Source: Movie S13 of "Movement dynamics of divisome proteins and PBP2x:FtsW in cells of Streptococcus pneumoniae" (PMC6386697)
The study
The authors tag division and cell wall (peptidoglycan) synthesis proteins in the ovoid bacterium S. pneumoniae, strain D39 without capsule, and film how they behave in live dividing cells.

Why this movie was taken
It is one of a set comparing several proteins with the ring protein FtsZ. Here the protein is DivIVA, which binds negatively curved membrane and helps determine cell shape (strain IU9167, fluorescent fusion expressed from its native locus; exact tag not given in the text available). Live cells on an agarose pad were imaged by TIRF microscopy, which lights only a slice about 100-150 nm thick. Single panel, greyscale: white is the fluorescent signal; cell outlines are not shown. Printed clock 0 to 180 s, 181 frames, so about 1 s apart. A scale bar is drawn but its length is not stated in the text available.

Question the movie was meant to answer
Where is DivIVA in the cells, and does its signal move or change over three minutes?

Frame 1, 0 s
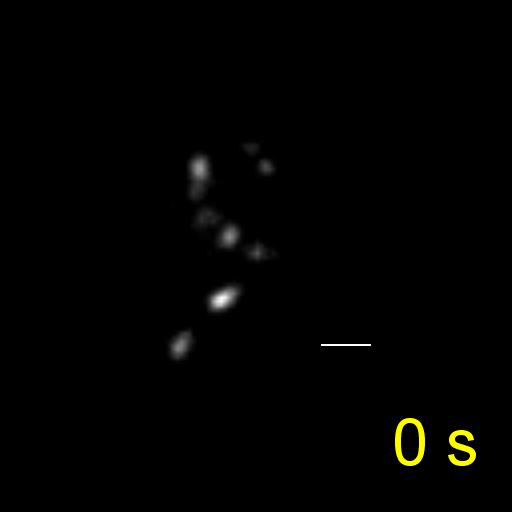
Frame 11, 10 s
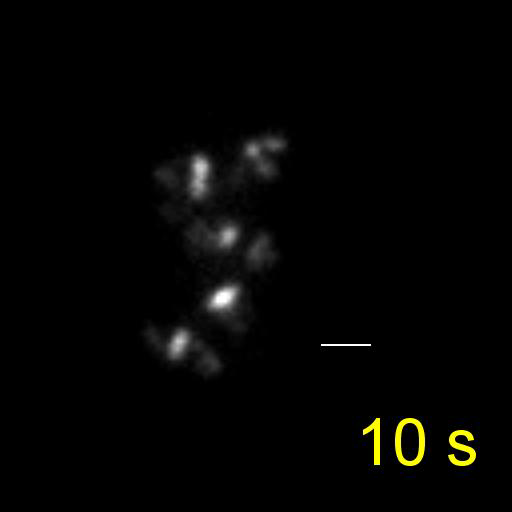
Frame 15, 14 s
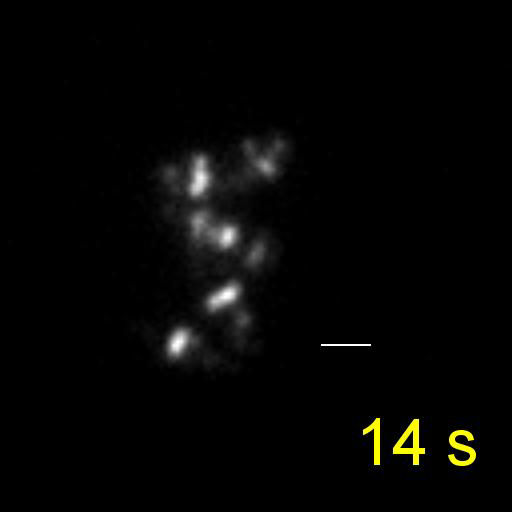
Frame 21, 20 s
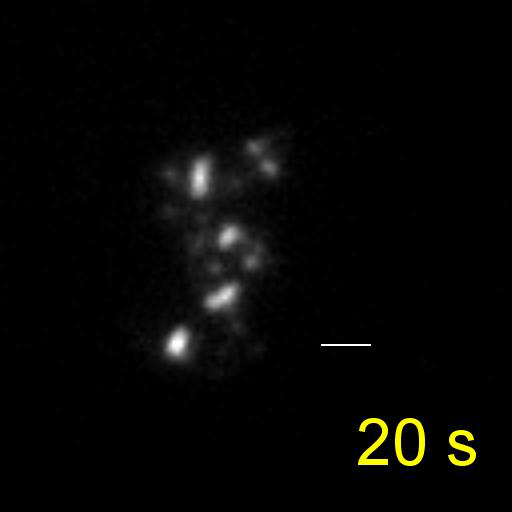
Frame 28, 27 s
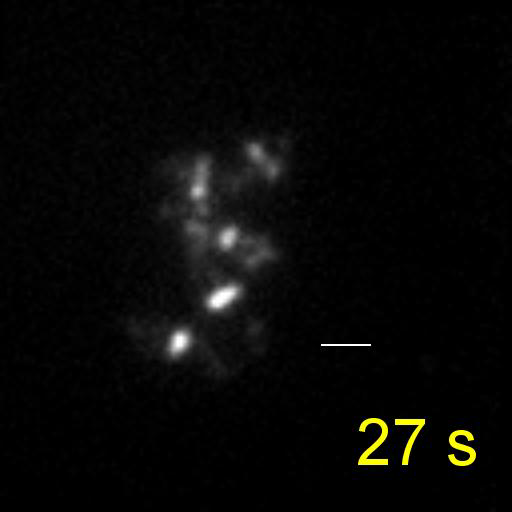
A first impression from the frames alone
The DivIVA sites may form two parallel two-cell chains, with the central patch and a weak focus as the junctions between sister cells. The notes treat the upper segments as septa of two side-by-side cells but leave the uppermost band and short bar unassigned. Seen in frames: the satellite of the uppermost band lies off that band's face, roughly along the perpendicular to it. On the opposite face, at a similar distance, a weak focus recurs (clear around 144-160 s), and this same focus flanks the upper segment. The central patch likewise lies roughly on the perpendicular through the short bar, between that bar and the lower segment. By eye, the two rows are about one scale bar apart. Inference: each row is outer pole, midcell, sister junction, midcell and, for the upper row, outer pole. That would make the short bar and uppermost band midcell sites of sister cells. One geometry would then explain nearly every recurring upper focus, including the arms at 180 s. Pneumococci are known to form pairs and short chains. No outlines are shown.

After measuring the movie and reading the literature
DivIVA marks middles, poles and junctions of cells
In one field, most of the scattered DivIVA spots fit two neighbouring pairs of pneumococcal cells, with a band across each cell's middle and weaker spots at cell ends, a layout already known for this protein and noted in the paper's own summary figure.

No outline image of this field was found, so the decisive test, whether the spots fall on real cell ends and junctions, could not be run. What follows rests on geometry in one movie.

Pneumococci divide at midcell and often stay attached as pairs, so a protein that marks division sites and curved cell ends should draw: end, middle, junction, middle, end. The first reader saw two such patterns side by side. In the pixels, 6 of 8 predicted faces of the four upper bands carry a focus 34-40 px away, against about one by chance. The weak focus lies on the normals of both the upper segment (0.4° off) and the uppermost band (3.2°), at an equal 35 px. An automatic version over the whole field gives 8 of 12 faces (p=0.001), and 6 of 12 for compact foci, while GpsB, MltG and FtsZ movies give 0 of 22, 1 of 38 and 2 of 66. The upper foci also shift together by 6-11 px while the two lower bands hardly move, as spots in one attached group would.

Several measurements go against parts of the claim. The short bar has no outer polar focus. The lower segment and central patch align loosely (9-30°). The rows splay from one bar apart to about two, so they are not parallel. Weak outer foci of the lower cells fit well when picked by hand, but the automatic test at that distance is not significant.

The central patch is also unlike the weak focus. In this one cell it loses half its share of the signal and becomes rounder, while the short bar and lower segment gain. Equally bright bands lose far less, which disfavours bleaching; local tilt remains possible. I read the lower row as one cell finishing division, and the upper row as a pair that has finished. That staging is inference.

The source paper already contains most of this. Its summary figure says DivIVA also locates to cell poles, its phase-contrast overlays of the same strain show bands with weak dots at poles and between touching cells, and its summation of this field labels the short bar equatorial. DivIVA at midcell and poles was reported in PMC3983041 and PMC11481917, and late relocation in PMC13712964.

What is left as new is the assignment of one field. A live septum-to-equator handover is the most novel reading, but it is one cell, with no fast anticorrelation and local movement. Interest is low.

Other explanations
1. Coincidence in a crowded field: against it, 6 of 8 faces (about 1 expected), automatic 8 of 12 (p=0.001), and 0-2 compact hits in each of three control movies; for it, the automatic 50-70 px test fails and foci were first chosen by eye. About 0.08.
2. Upper foci are nascent equatorial rings, not poles: the 0.7 µm distance could suit equators, but the foci are compact, J serves two bands at once, and the paper detects no DivIVA in nascent rings. Weak lower patches at 34-39 px may be incipient equators. About 0.07.
3. Optical ghost: foci lie in different directions from each band, fluctuations correlate weakly with the neighbouring band (0.08-0.29), and other proteins' movies lack them. About 0.02.
4. For the central-patch fade only, bleaching or local tilt: bleaching is disfavoured because two bright bands keep 0.77-0.86 of share and the patch 0.51; tilt stays open because the upper group moves 6-11 px. About 0.25. The display offset rises early (background 0 to about 14), so trends use background-subtracted frames after 10 s; the patch reaches saturation in 8 frames, all in the first 60.

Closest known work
Nearest: PMC3983041 (passages opened), DivIVA-GFP at midcell and cell poles in S. pneumoniae; same layout, stills. PMC11481917 (passages opened): DivIVA-HT septal and polar, polar foci by STED, enriched at constricting sites; population data. PMC13712964 (passages opened): DivIVA-mGFP polar and septal counts, late relocation to equators, its phosphorylation sensor persisting at new poles and appearing at old poles. PMC1797354 (tried, unavailable; contents not verified). Source PMC6386697 (passages and listed figures opened). Left as new: only the assignment of this one field.

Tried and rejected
First lower-segment fit was pulled towards the upper segment (centre y=213; patch 29.7° off); the joint fit still varies with window (9-22°). Outer pole of the short bar: none. Fast anticorrelation of patch and short bar: none. Automatic far-pole test: not significant. The automatic score counted one piece of clock text as an MltG focus and one elongated part of the lower segment as a DivIVA focus; compact-only counts drop the latter. Outlines of this field: none found. My earlier statement that the paper does not mention poles was wrong (Fig 9).

